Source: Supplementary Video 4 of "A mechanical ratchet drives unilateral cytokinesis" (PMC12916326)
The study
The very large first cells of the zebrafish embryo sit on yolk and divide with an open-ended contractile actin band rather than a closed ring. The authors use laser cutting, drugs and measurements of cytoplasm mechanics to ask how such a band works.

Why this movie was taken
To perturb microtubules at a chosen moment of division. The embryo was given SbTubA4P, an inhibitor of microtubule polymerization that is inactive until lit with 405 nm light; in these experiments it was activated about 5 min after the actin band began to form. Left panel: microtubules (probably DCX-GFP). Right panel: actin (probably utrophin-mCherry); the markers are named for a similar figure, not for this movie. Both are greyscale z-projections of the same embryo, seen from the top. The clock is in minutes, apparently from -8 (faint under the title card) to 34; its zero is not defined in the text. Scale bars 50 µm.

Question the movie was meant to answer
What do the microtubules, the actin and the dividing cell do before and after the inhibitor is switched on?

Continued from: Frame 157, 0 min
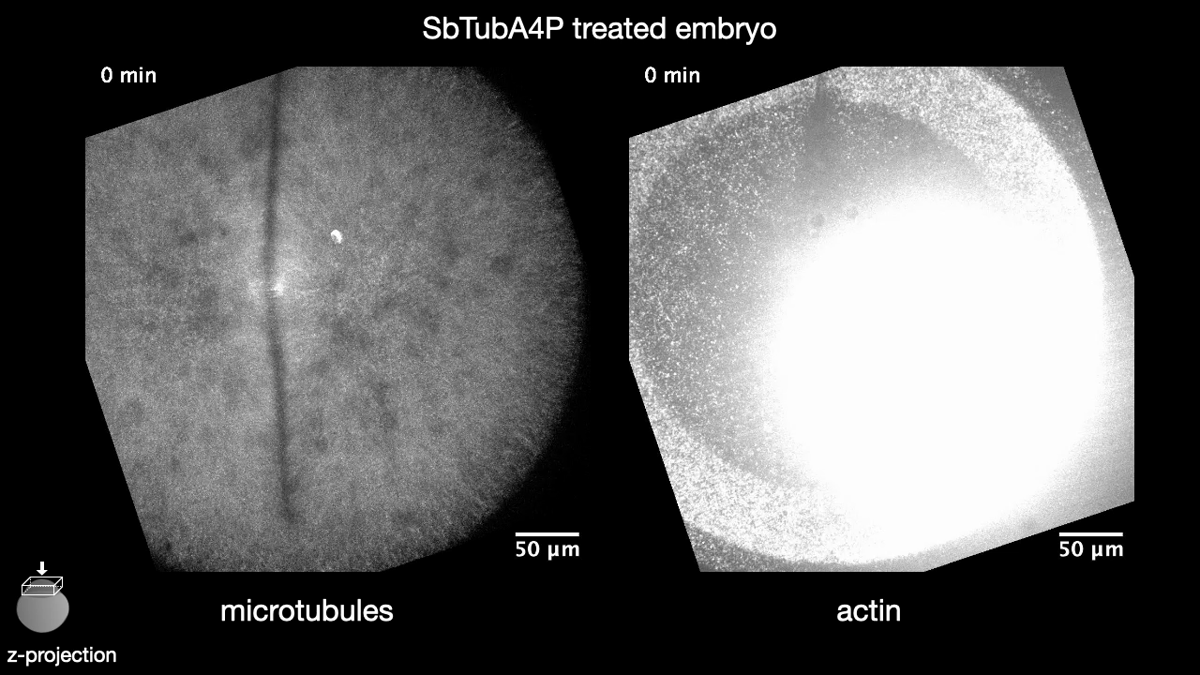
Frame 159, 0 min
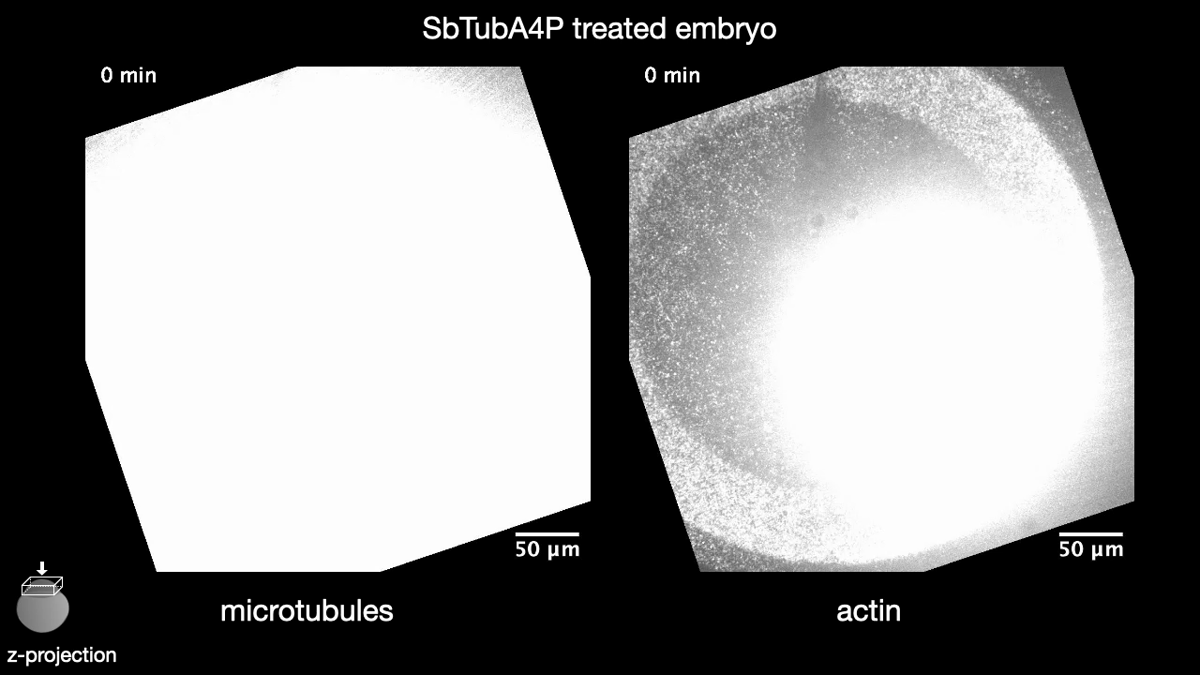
The embryo is still at the moment of inhibitor activation, and nothing biological can be read from the microtubules here. Light now floods nearly the whole microtubule view, as it already did much of the actin view. This is almost certainly the 405 nm pulse or fluorescence it excites, since no polymerization could fill the cell evenly to saturation while the clock stands at zero. The last sharp image of asters and seam therefore preceded the pulse and is the pre-drug baseline.

The actin view is unchanged. A short stretch of the cleared stripe remains visible outside the glare, in line with the microtubule seam, so that part of the cortex is still patterned.

Activated SbTubA4P is probably beginning to bind free tubulin, but polymer loss will show only once the light is off: fading radial fibres at the margin and a blurring seam would be the first signs.

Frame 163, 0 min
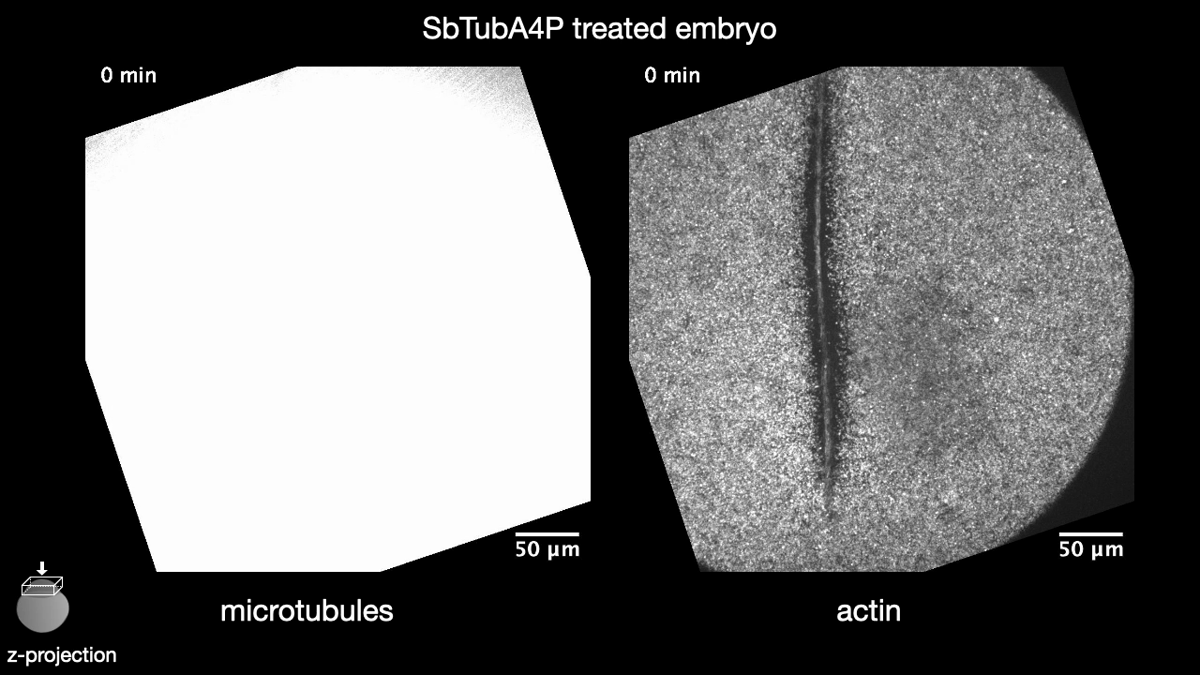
The actin band has come through the activating light intact and is apparently still assembling. With the glare gone from the actin view, the cleared stripe runs through at least 350 µm of the visible cortex, against about 320 µm just before the pulse. Its middle line remains continuous, and the one tip in view tapers into ordinary actin speckle, so the band is still open-ended. This modest gain fits its earlier growth, and under a minute may be too short for drug-induced microtubule loss to reach the cortex.

A diffuse patch of dimmer actin beside the band lies where the glare was strongest. The pulse probably bleached the utrophin reporter there, although local actin loss is possible. If so, more SbTubA4P may have been activated on that side, at least until it diffused.

The microtubule view is still saturated, so the band's survival cannot yet be called independent of microtubules.

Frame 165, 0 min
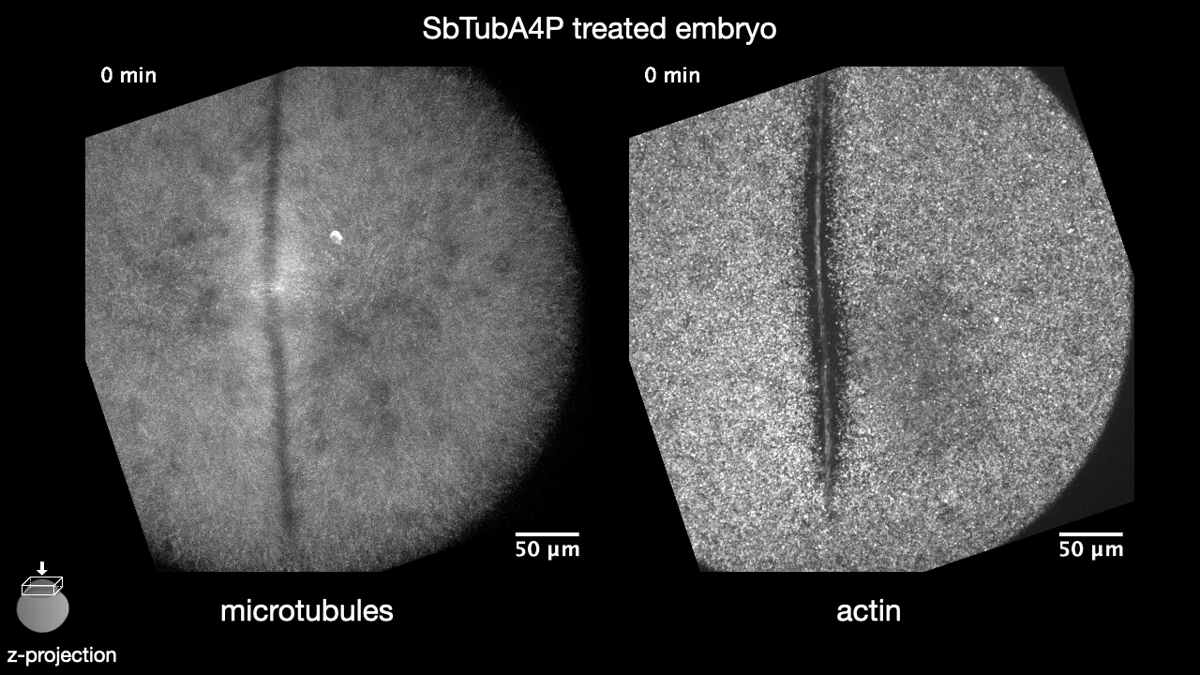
The asters have survived the activating pulse, at least at first: with the light off, microtubules still fill both halves of the cell, fine radial fibres still reach the margin, and the seam between them remains continuous on both sides of the bright midzone remnant. Any drug effect is therefore not yet large enough to erase the overall architecture. That is reasonable within the first minute, since SbTubA4P must bind free tubulin before existing polymers shrink away by normal turnover.

The seam still reaches roughly 30 µm beyond the actin tip, so the patterning cue that seems to lead the band also persists. The actin view has not changed, so the band's continued assembly so far happened with microtubules present and says nothing yet about independence from them.

The aster facing the dim actin patch is also somewhat darker there. Bleaching of both reporters is the simplest explanation, though early local microtubule loss or pre-existing dark inclusions could contribute.

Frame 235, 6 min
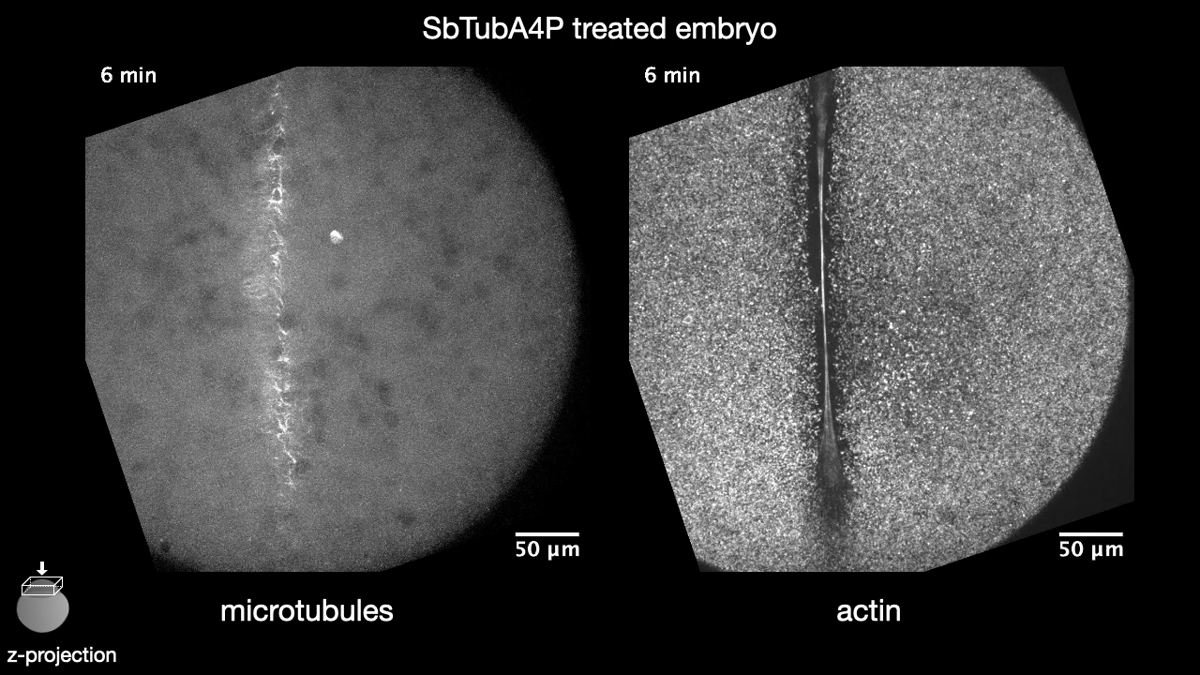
The inhibitor has now taken effect: the asters collapse while the band keeps organising. Radial fibres at the margin are still distinct at 1 min, fade by 2 min and are gone by about 3.5 min, leaving a flat haze, probably reporter released from polymer. Along the furrow the opposite happens. Short, curled bundles appear around the midzone remnant within 1 min, line most of the former seam by 2 min, peak near 3.5 min and thin out by 6 min. They probably belong to the furrow microtubule array, which in zebrafish first forms across the cleavage plane (PMC2686166). Slower turnover would let them survive, and freed reporter may settle on them. Microtubule loss is therefore incomplete exactly where the band sits.

The cleared stripe extends about 40 µm more in the first 2 min, but aster fibres are still present then, so this growth is not proof of independence. The stripe persists after the asters are gone.

From 3 min the middle actin line sharpens and brightens from the older part outward, probably as myosin compacts filaments. Its outer end remains a loose fan, and the stripe there becomes fuzzier by 6 min.

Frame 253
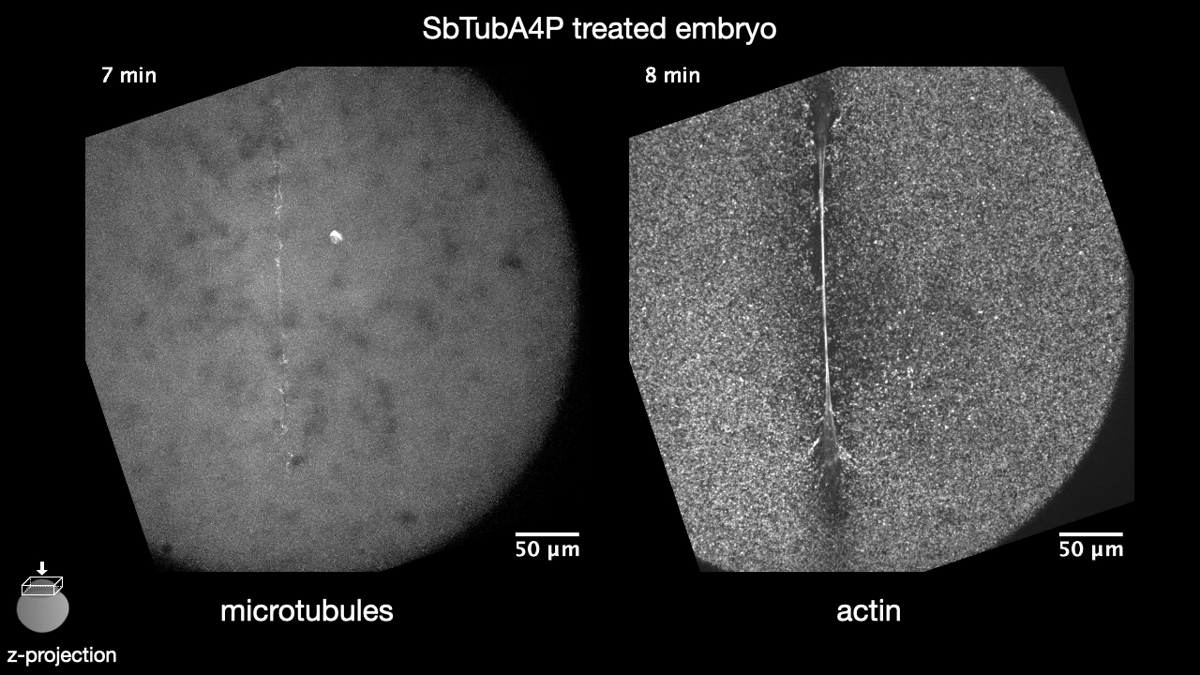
The furrow's microtubules are now giving way too, while the compacted middle of the actin band stays intact without them. The curled bundles dim from about 5.5 min and by 7.5 min leave a thin row of puncta in a haze of probably unbound reporter. They outlasted the asters but were only slower to disassemble. The off-furrow spot does not fade, so it is not ordinary dynamic polymer, which fits the polar body guess.

Actin over the whole cortex dims as well, by about a fifth since 5 min. Photobleaching would be slower. Entry into the next mitosis is a likelier cause: a second inhibitor-treated embryo of this study dims at the same stage and later recovers, whereas its interphase-arrested embryo only declines slowly. The cell cycle probably runs on without asters.

The middle actin line remains continuous, sharp and straight, so crosslinking and myosin tension probably still hold it. At its ends the loose fan narrows, and bright actin spikes gather at its shoulders, with similar patches near the opposite end. Poorly anchored ends puckering nearby cortex could explain this, though local actin assembly is possible. No retreat of the band is clear yet.

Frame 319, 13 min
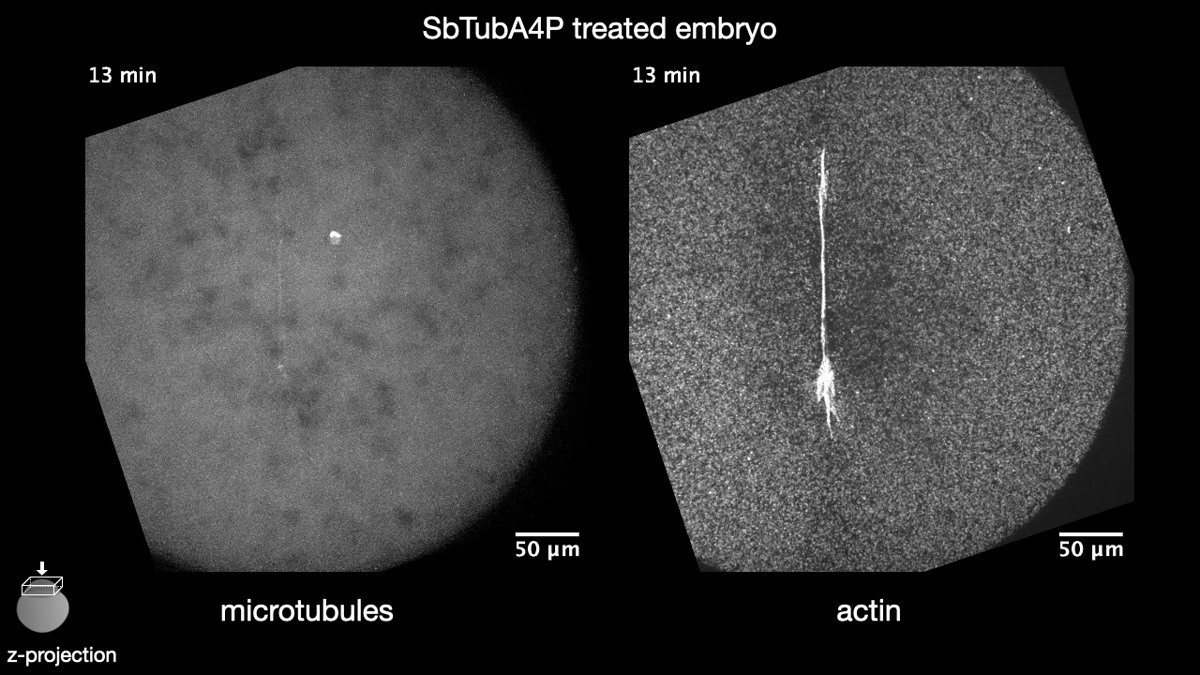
The actin band is now losing ground, then pausing. Both ends begin to retreat between 8 and 9 min, after most visible microtubules have gone, and the structure shortens from roughly 275 µm at 9 min to 230 µm by about 11 min. From there to 13 min its length barely changes. The furrow's microtubule puncta dwindle almost to nothing.

The ends look dragged rather than simply dissolved. Actin spikes splay widely from both ends at 9 min, then fold toward the band axis, ending as one dense, bright brush and one narrow tuft, while the actin in the band as a whole increases. Myosin is probably still pulling, and the surrounding cortex and cytoplasm, without asters to stiffen them, no longer hold the ends. Inward pulling could also mean deepening: in side view, another embryo given this treatment shows its furrow sinking over this period, a depth this view cannot show.

Cortex-wide actin sits at its lowest, consistent with mitosis, when reduced stiffness and signalling would be expected even in an untreated cell. Speckled actin largely refills the cleared stripe beyond the ends. Lost anchorage, lost signalling and the cell-cycle state therefore remain hard to separate.

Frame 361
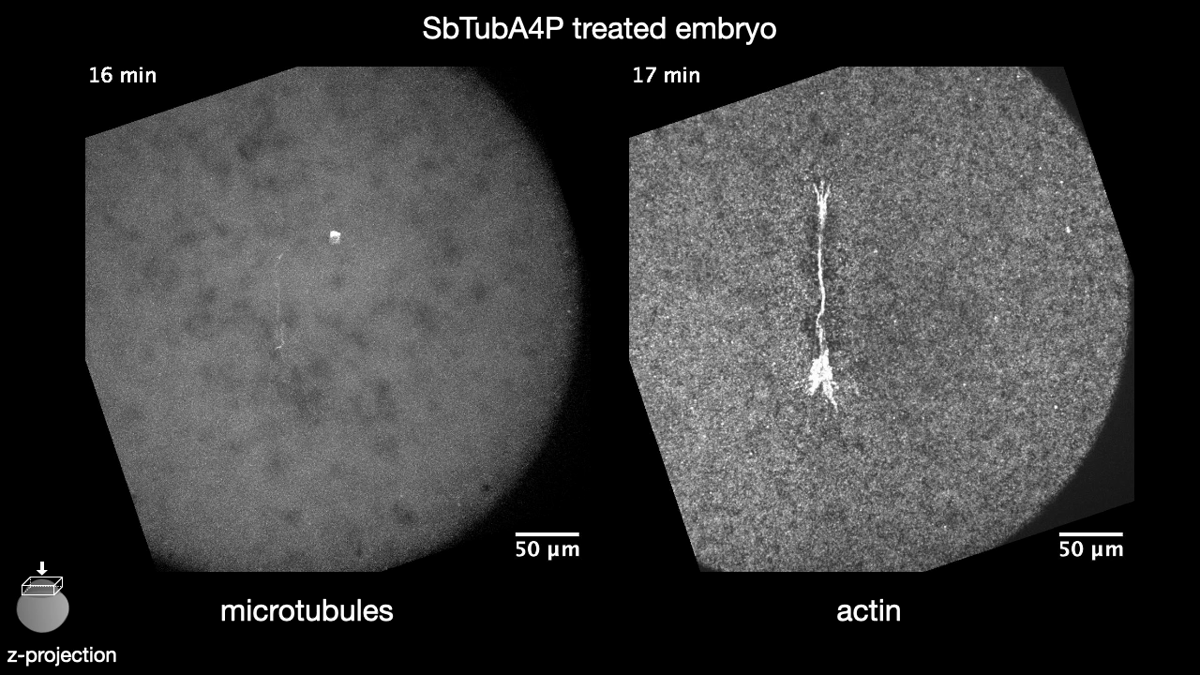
After its pause, the band collapses inward again and its middle goes slack. It holds near 222 µm until about 14 min, then shortens to roughly 175 µm by 17 min, at 15–20 µm/min. The end with the narrow tuft retreats about 30 µm, the brush end closer to 20 µm. The middle actin line is straight at 13 min, then turns wavy and by 17 min is kinked near the denser brush. A taut cable should stay straight, so tension has probably fallen, or the ends approach faster than the line can shorten. Total actin in the band peaks near 14 min and then declines, so filament loss now contributes.

Actin across the rest of the cortex starts to recover from about 15 min. If the earlier dip marked mitosis, the band slackens as the cell leaves it. In the authors' side view of a dividing embryo, the furrow also slips back at the end of mitosis until new interphase asters stabilise it; here no asters regrow.

The narrow tuft opens into a fork and the dense brush splays wider, as expected if bundled filaments lose cohesion. A faint microtubule remnant along the middle line shortens with the band.

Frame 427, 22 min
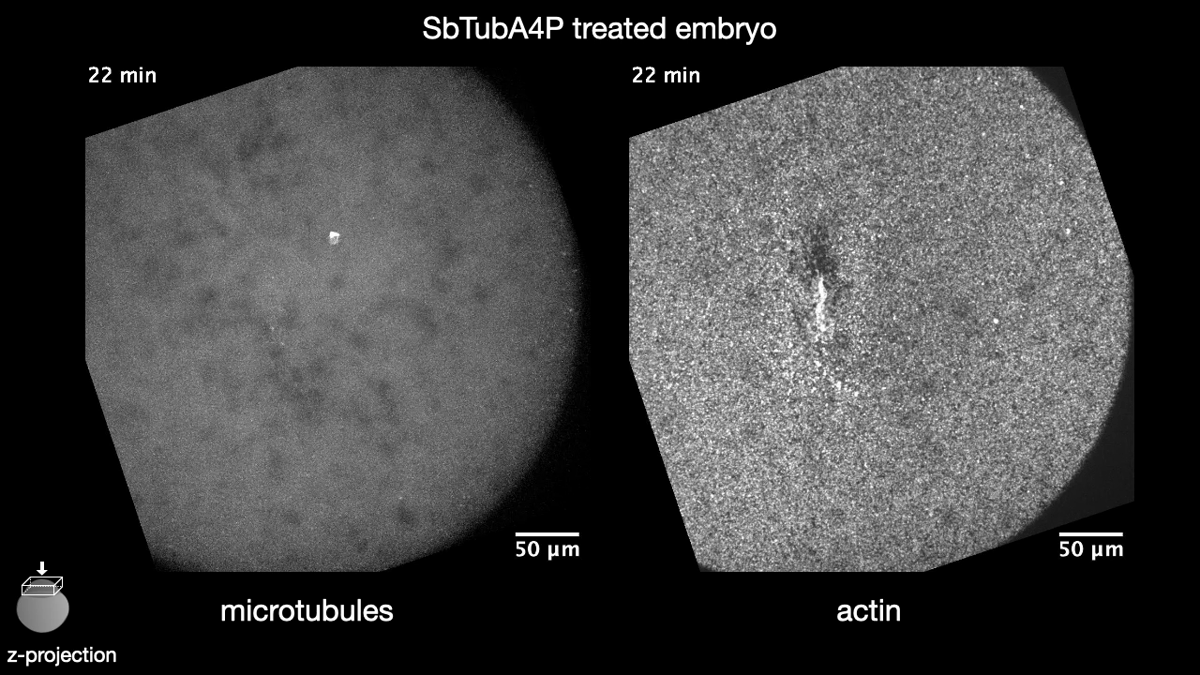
The cell is now dismantling its actin band, and cytokinesis looks to be failing. Between 17 and 22 min the band falls from about 175 to 50 µm, and the way it is lost changes. Around 18 min the line beside the narrow tuft thins and vanishes in place, cutting some 60 µm off the band within about a minute and leaving an actin-poor patch; the stranded tuft breaks into puncta. The new end then holds nearly still, without recoil. The opposite brush fragments more slowly, leaving puncta close to where it stood. So dragging no longer explains the shortening; filament disassembly in place, or severing after crosslinks fail, probably dominates.

From 19 to 21 min the remaining line separates into parallel strands, through unbundling or perhaps opening furrow lips. Speckled cortex closes over most of the former band, as expected if the furrow is regressing, though this view cannot show depth. The whole cortex has by now regained nearly all its earlier actin signal, so the cell has probably returned to interphase, yet it rebuilds no band.

The microtubule remnant shrinks to faint dots and no asters regrow, so the inhibitor still holds.

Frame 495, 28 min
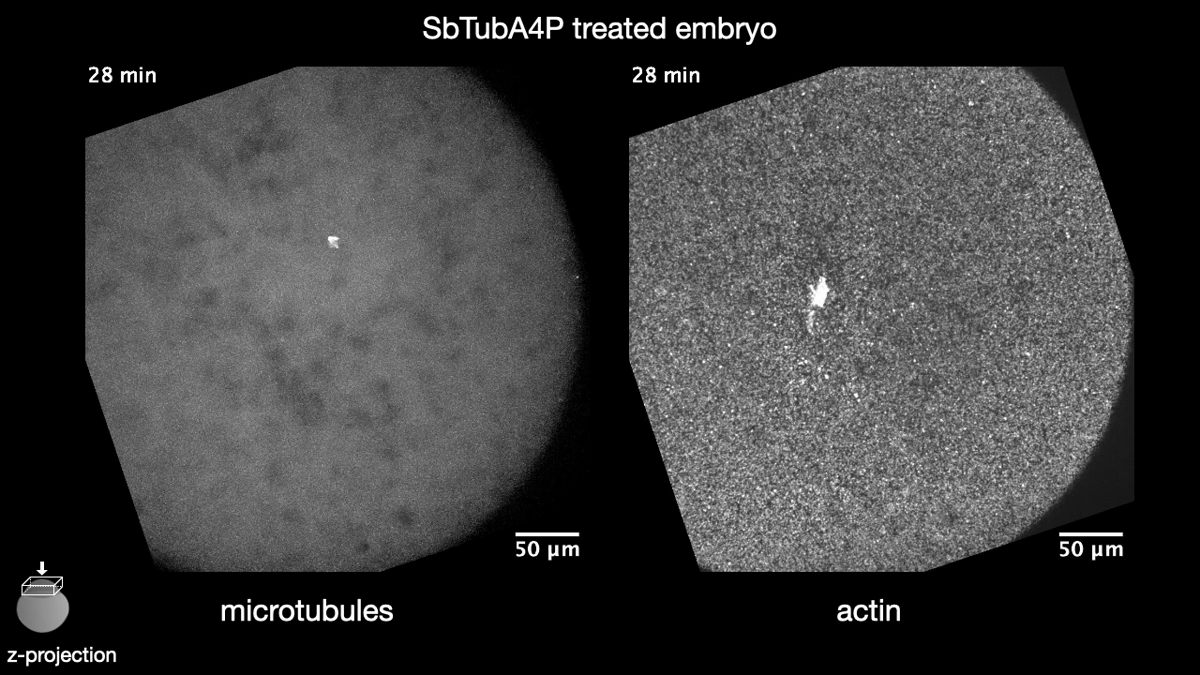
The failed band is now condensing into a single actin clump. Its main body shrinks from about 50 to 25 µm, far more slowly than before. One end stays nearly fixed while the strands toward the other draw together, leaving a dense, bright body with a thin tail. Pure disassembly should have left it dimmer, so my last note probably overstated filament loss for this surviving piece: residual myosin or crosslinkers may be gathering loose filaments with nothing anchored to resist, although a folded membrane pocket could look similar.

The actin-poor patch beyond the fixed end shrinks from about 23 min and is faint by 28 min, and the puncta at the opposite end thin out, so no cleared stripe remains to suggest an active furrow signal.

From about 26 min actin dims across the whole cortex for a second time, some 20 min after the first dip began. The cell has therefore probably entered another mitosis: its cycle keeps running while division fails. The last furrow microtubule dots vanish, and no asters or second band appeared in the interphase between. The drug probably still blocks the asters needed to specify a furrow.

